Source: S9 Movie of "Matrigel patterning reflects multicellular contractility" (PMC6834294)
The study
The authors seed cultured cells on a layer of Matrigel, a soft extracellular matrix gel, film them by time-lapse microscopy, and measure cell-covered and cell-free areas over time. They combine this with a computational model and test the role of non-muscle myosin II, the motor that drives cell contractility.

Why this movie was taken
It compares A431 human epithelial carcinoma cells with and without inhibitors. Left: no inhibitor (Ctrl). A grey line divides this side into upper and lower halves; the caption calls it one panel, and the lower half has no treatment label of its own. Top right: 10 µM blebbistatin, which inhibits type II myosins directly. Bottom right: 30 µM Y27632, which inhibits Rho kinase, an activator of non-muscle myosin II. Phase contrast, 10x objective, no fluorescent marker shown; images are stitched from adjacent fields. Seeding density 1600 cells/mm2 (about 66% coverage). One image about every 10 min, clock from 0 to 21 h. Scale bar 500 µm.

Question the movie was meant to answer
How does the arrangement of the cells on the gel change over time, and does it differ between untreated and inhibitor-treated cultures?

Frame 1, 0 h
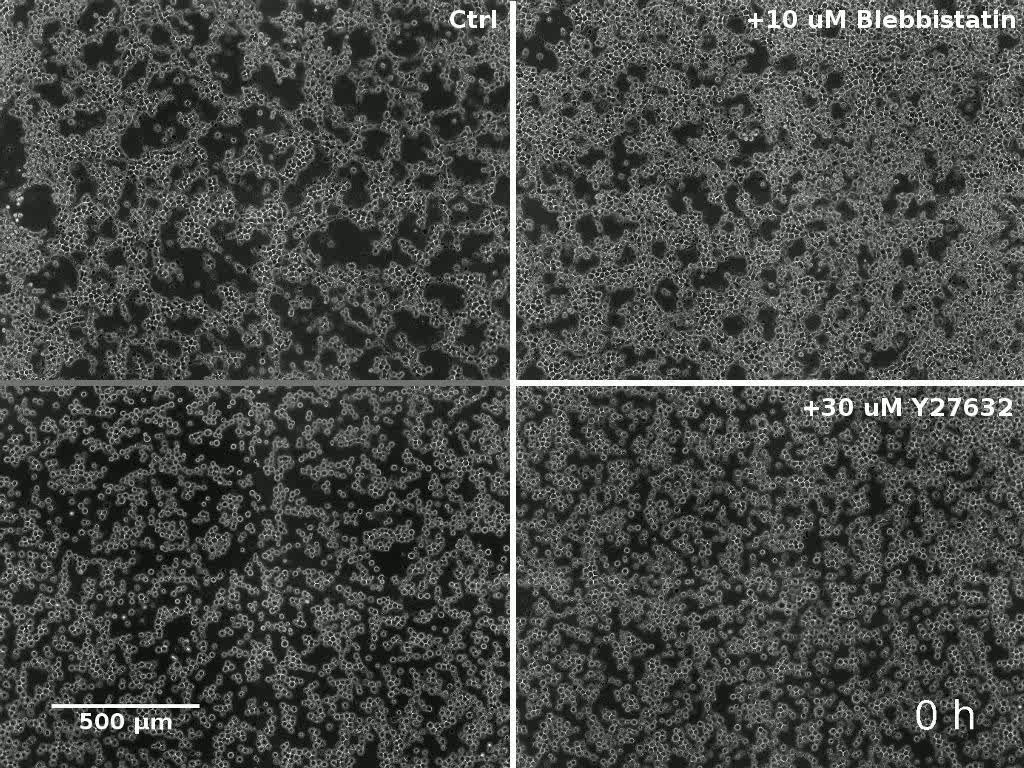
A431 cells are epithelial carcinoma cells that grip the laminin-rich Matrigel through integrins and one another through cadherin junctions, with an actomyosin cortex linked to both. In such cells, non-muscle myosin II tenses the cortex and can pull on neighbours and on a gel soft enough to yield. Rho kinase sustains this tension by promoting phosphorylation of the myosin light chain, so Y27632 weakens the activating signal (and other Rho kinase outputs), whereas blebbistatin blocks the motor itself. The experiment asks whether contractility governs how a patchy layer rearranges: cells could spread and close the gaps, or pull together and enlarge them.

At clock 0 the cells have settled but probably spread little. In the lower control and Y27632 cultures most are still round and bright-edged, lying singly, in short chains or in small clumps with irregular bare gel between them. In the upper control and blebbistatin cultures, cells already touch in broad, connected patches around discrete gaps, which probably reflects denser local seeding, more time to attach, or both. The blebbistatin field starts the most covered and the lower control among the sparsest, so these gaps cannot yet be credited to a drug; each culture must be judged against its own start.

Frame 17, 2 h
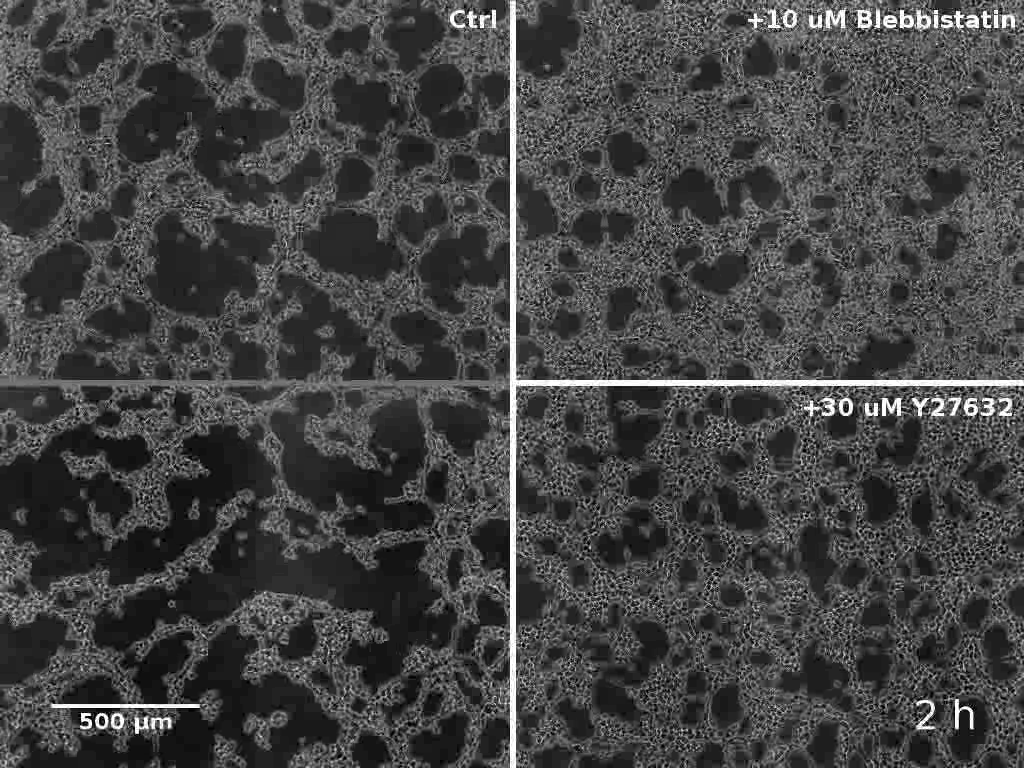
The untreated cells are pulling together faster than they spread, turning a scattered layer into a network. In the lower control, single round cells first link into chains and small islands, well within the first hour. These then compact into cords and clumps while the bare gel between them widens and merges. In the upper control, already connected, the gaps enlarge and round up, and the cells between them are squeezed into strands. Straight bridges and smooth, curved gap edges suggest tension carried through cell-cell junctions, probably generated by myosin II, with the gel perhaps yielding too. Crawling combined with adhesion could also contribute.

The Y27632 cells began similarly round, though somewhat denser, yet they flatten into a continuous sheet with discrete, rounded gaps. The blebbistatin cells also stay largely confluent, although some gaps grow as others shrink. Rearrangement is therefore altered rather than abolished, perhaps through residual contractility or adhesion. Both results fit reduced tension, but the denser starts still favour coverage.

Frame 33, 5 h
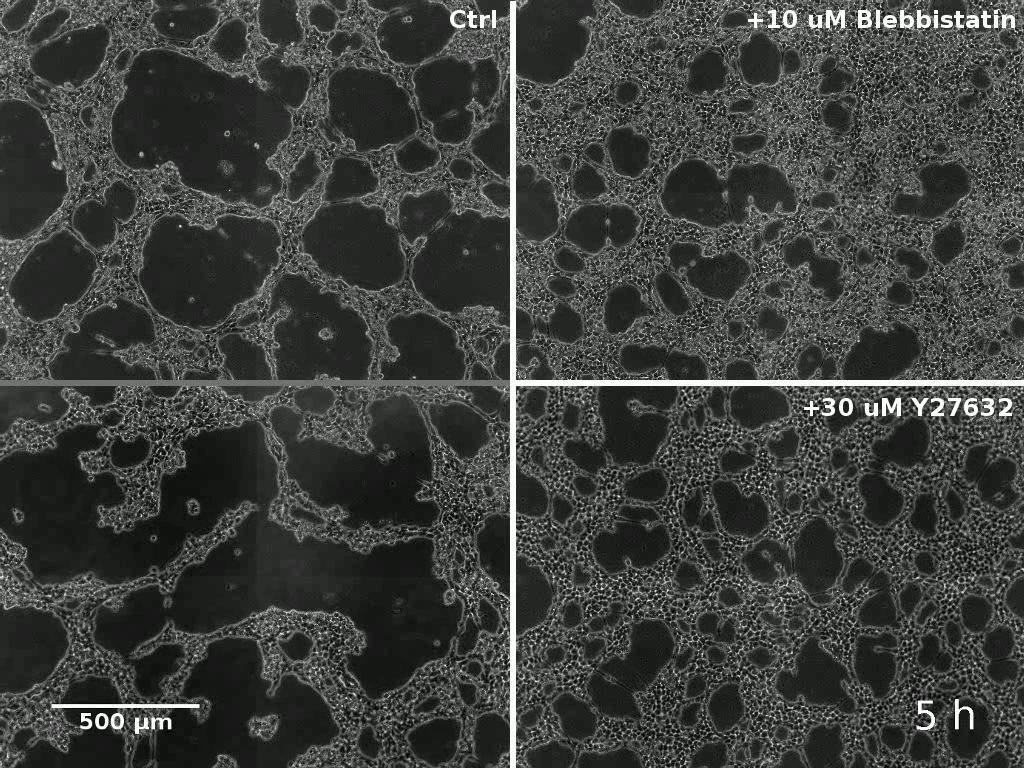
The untreated layer has moved from assembling a network to coarsening it. In the upper control, two large gaps already met through a narrow mouth at 2 h. The tongue of cells still dividing them shortens, so the mouth widens into one gap by about 3 h, whose outline then rounds up more slowly. In the lower control, small holes close as cords compact, while some thin bridges disappear and larger bare areas join. This fits cells pulling through their junctions until the weakest strands fail. Yet one long cord with a free end barely shortens, so adhesion to the gel probably resists that pull.

Both inhibited cultures stay largely sheet-like, but they also coarsen. With blebbistatin, two central gaps join almost completely, leaving remnants of the dividing strand, while some small gaps narrow. With Y27632, several gaps merge and fine, stretched-looking strands still cross others. Bare gel rises by about 8 points of the field in each, as in the lower control and against about 14 in the upper. Inhibition therefore leaves considerable pulling, or cohesion, in place, and starting density still complicates the comparison.

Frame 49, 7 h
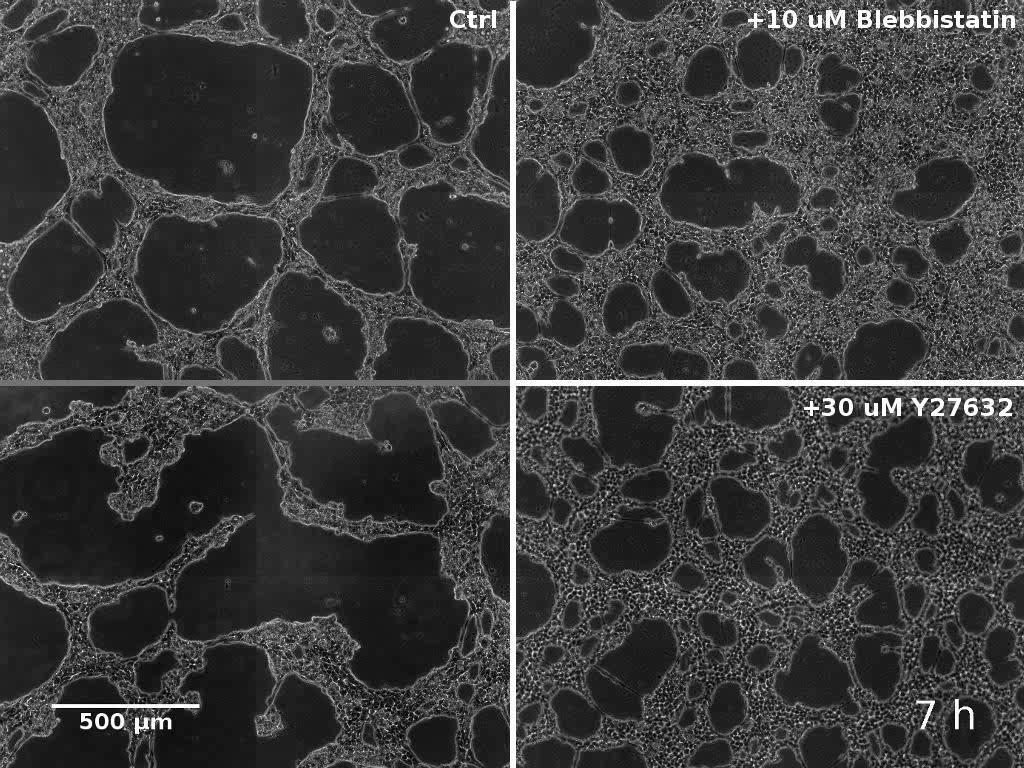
The untreated layer is now mostly relaxing the shapes left by earlier ruptures, with fewer new breaks. In the upper control, the largest gap absorbs its neighbour and its ragged margin becomes smooth and nearly straight-sided. Another dividing strand fails, while several small holes narrow or close. Large gaps gaining as small ones vanish fits tension along cell-lined edges, probably from actomyosin coupled through junctions.

In the lower control, clumps compact and holes inside them shrink, and a paired strand zips into one cord. One cord tip also reaches the neighbouring mass and joins it, so crawling or protrusion is rebuilding links as well. The long free-ended cord loses only about 30 µm, which strengthens the case for anchorage to the gel.

The inhibited sheets are more continuous but not static. With blebbistatin, strand remnants draw back into the gap margins and some small holes shrink; with Y27632, two gaps merge and a notch flattens, yet thin strands persist. Bare gel grows by about 5 points of the field in each, as in the lower control and somewhat less than in the upper, so leftover contractility or cohesion is still opening these sheets.

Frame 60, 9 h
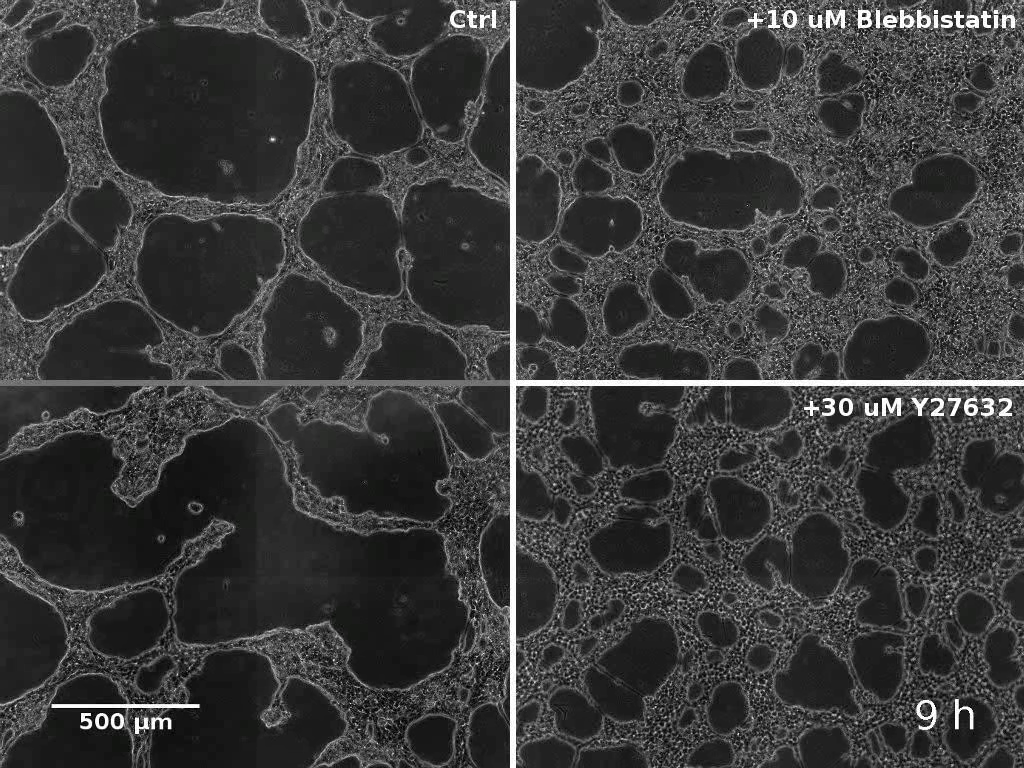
The untreated network is still relaxing, by retraction, compaction and new contact together. In the lower control, the long free-ended cord, which earlier seemed firmly anchored, loses its thin tip about midway through the interval. It ends blunt and roughly 70 µm shorter, as if a last adhesion to the gel let go and cortical tension drew the tip cells in. Anchorage therefore slows retraction rather than preventing it. Nearby, a short side branch meets the mass below and becomes a continuous bridge, so protrusion or migration is still making links. The lobed clump above closes its internal holes and tapers as it compacts.

In the upper control, most strands hold, but cells draw away from the middle of the bridge along the top of the largest gap, leaving only fine threads between two tapering ends. That gap widens slightly and small holes shrink.

Blebbistatin-treated cells draw one strand remnant into the rim of the central gap, leaving it nearly elliptical. With Y27632, some dividing strands thin but others persist. Bare gel grows by about 3 points of the field in all four areas, so opening is now no slower with inhibitor, although the inhibited sheets remain much more covered.

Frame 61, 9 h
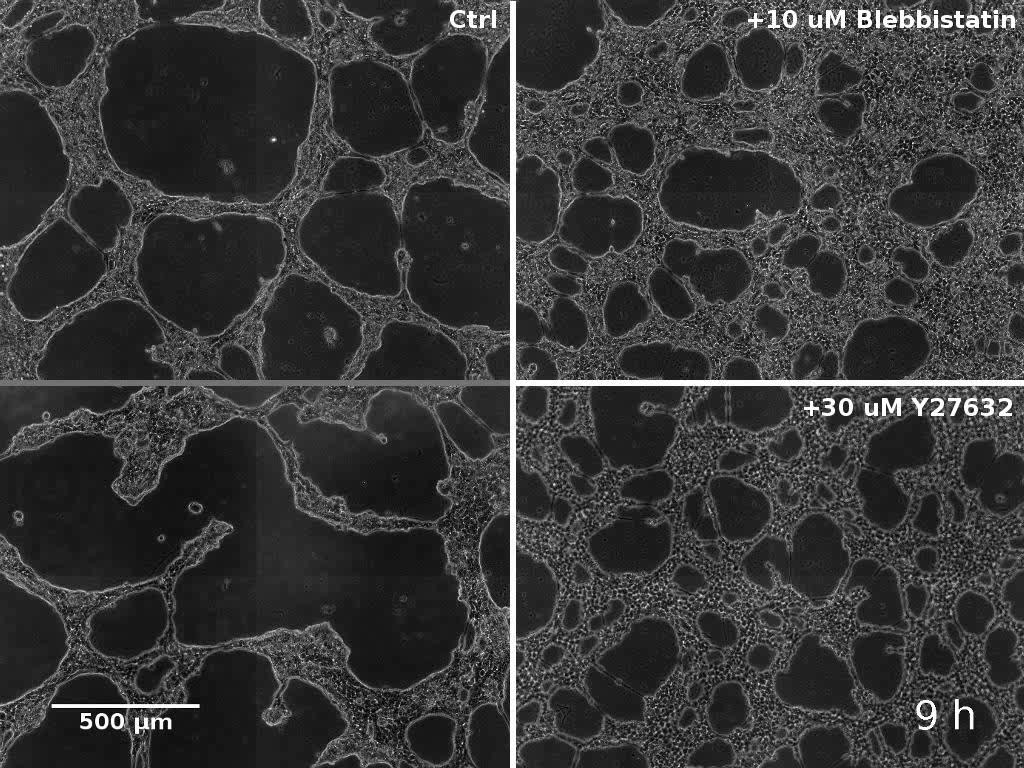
The cultures barely rearrange over this short interval, in which the clock stays at 9 h, so the untreated network is close to mechanical balance on a scale of minutes. In the upper control, every remaining strand holds, including the thin ones between neighbouring gaps and the thread-like bridge above the largest gap, which keeps its outline.

In the lower control, the long cord that lost its tip earlier still creeps inward by a few micrometres. After the fast release of its tip, its cells therefore continue to draw in slowly, as expected if cortical tension works against adhesions that slip or turn over rather than holding fast.

The blebbistatin and Y27632 sheets also keep their gaps and fine strands, and the bare area does not measurably change in any of the four areas. Such brief stability alone does not separate weaker tension from balanced tension; only the longer trend can.

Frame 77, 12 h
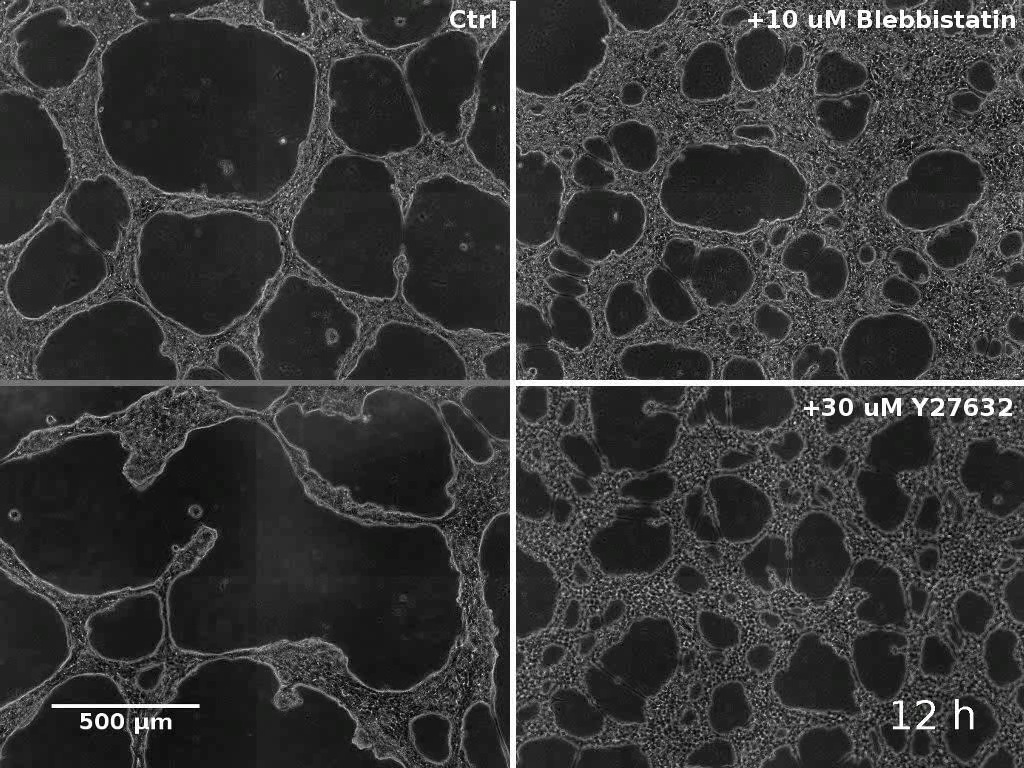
The untreated network is still coarsening, mostly by slow retraction, with one clear rupture. In the upper control, the strand dividing a small gap from the larger one below it gives way at about 11 to 12 h. The joined margin then smooths quickly, leaving one oval gap, as expected if the surviving edge cells carry tension through their junctions. The bridge above the largest gap remains drawn out to threads.

In the lower control, the free-ended cord shortens further and its end thickens, so its cells are being packed inward rather than lost. The clump above blunts, a thin projection beyond it retracts, and the lower mass loses its peak. A small isolated body, probably one or a few cells, meets the cord's side, so new contacts still form.

The blebbistatin sheet draws the last spike into the rim of its central gap while its gaps keep enlarging: bare gel rises from about 30 to 35% of the field, as fast as in either control half. With Y27632, many small gaps and fine strands remain and bare gel gains only about 2 points. Residual or returning contractility under blebbistatin could explain the difference, although the denser starts remain a caveat.

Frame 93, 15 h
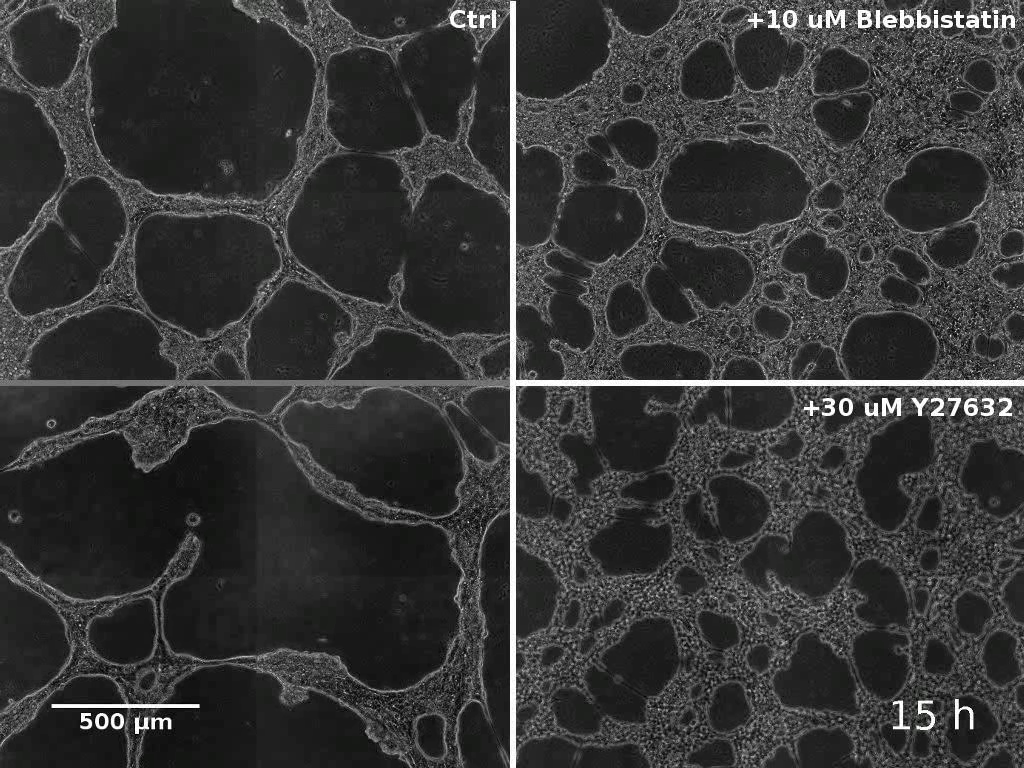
The untreated network is still coarsening under tension. In the upper control, the bridge above the largest gap, reduced to threads since about 8 h, finally fails: the stubs first stand apart, then at about 15 h both spring back between images 10 min apart and the gap opens into its neighbour. Slow thinning followed by fast recoil is what stored tension would give. The long strand between two other large gaps also thins and has apparently parted by 15 h, leaving a tapered spike above and a knob below. Nearby, a gap margin sweeps onto an isolated body and takes it in.

In the lower control, the free-ended cord keeps shortening, swings more upright and absorbs the body at its side. The long arched cord straightens, and neighbouring clumps flatten and blunt, as expected if edge tension outweighs anchorage.

Both inhibited sheets also lose dividing strands. With blebbistatin, neighbouring gaps largely merge and bare gel rises by about 4 points of the field, as in the controls. With Y27632 it rises by only about 1 point; strands part, but their remnants persist as ragged projections for hours, which probably reflects weaker edge tension.

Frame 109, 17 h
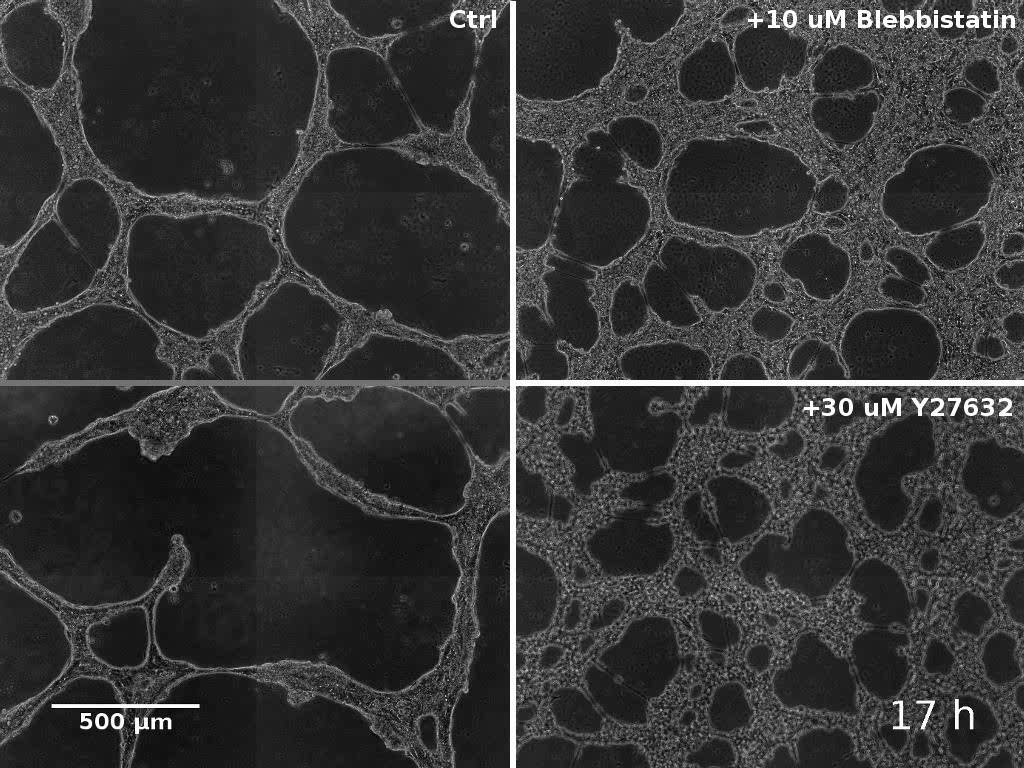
The untreated network is still releasing tension after ruptures and gathering cells into fewer cords. In the upper control, the tapered spike and knob between the two large gaps withdraw mostly by about 16 h. Their joined outline then smooths as the knob is absorbed into the lower margin. Such quick recoil fits actomyosin tension along junction-linked edge cells.

In the lower control, the free-ended cord shortens and bends. A round body near its tip approaches and attaches by about 16 h, then moves with the retracting tip, so new adhesions appear to transmit pull. Late on, one of two neighbouring strands seems to part, leaving a stub, and small holes narrow or close.

Blebbistatin-treated cells lose several thin strands, so a chain of neighbouring gaps merges and the largest gap reaches about 0.16 mm², although the central gap barely changes. Bare gel gains about 4 points of the field, at least as much as in the controls; Y27632 cells largely keep their pattern, with about 1 point. The two treatments therefore no longer behave alike: the blebbistatin sheet is opening at a control-like pace, perhaps because some myosin II activity remains or returns.

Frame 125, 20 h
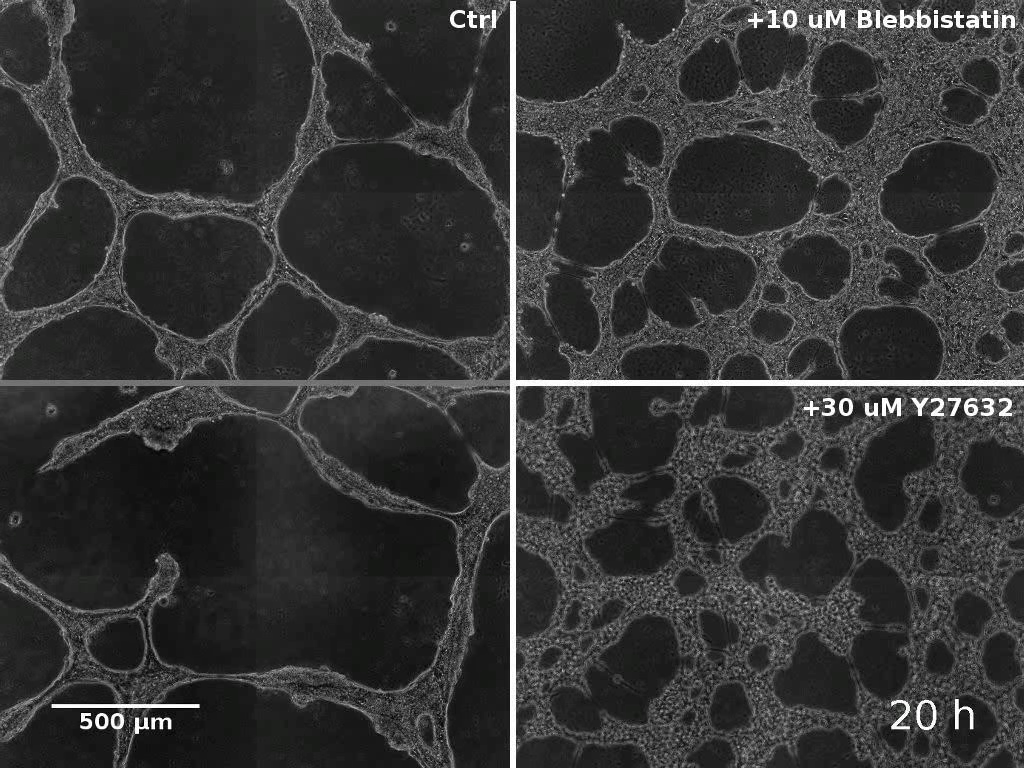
The untreated network is still failing at its thinnest links and pulling the freed ends in. In the upper control, the fine strand left between two gaps hardly changes until about 19 to 20 h. It then shortens to a stub within tens of minutes and becomes a small knob on the wall of a single gap. Stored tension released as its far hold gives way would explain this. Another thin bridge, by the clump near the top, also fails and leaves a spike.

In the lower control, a cord that reached the field edge now ends free. Its tip draws in about 120 µm, fastest at about 18 h, as the cord thickens. The older free-ended cord shortens to a blunt hook, and clump edges flatten. Actomyosin pull opposed by adhesion would give such retraction, quick at release and slow afterwards.

The blebbistatin sheet loses several dividing strands, whose remnants stay as prongs, yet its bare gel still rises by about 4 points of the field, more than in either control half. With Y27632, two neighbouring gaps appear to join while most strands persist. The prongs suggest that freed ends recoil weakly under inhibition, even where the surrounding sheet keeps opening.

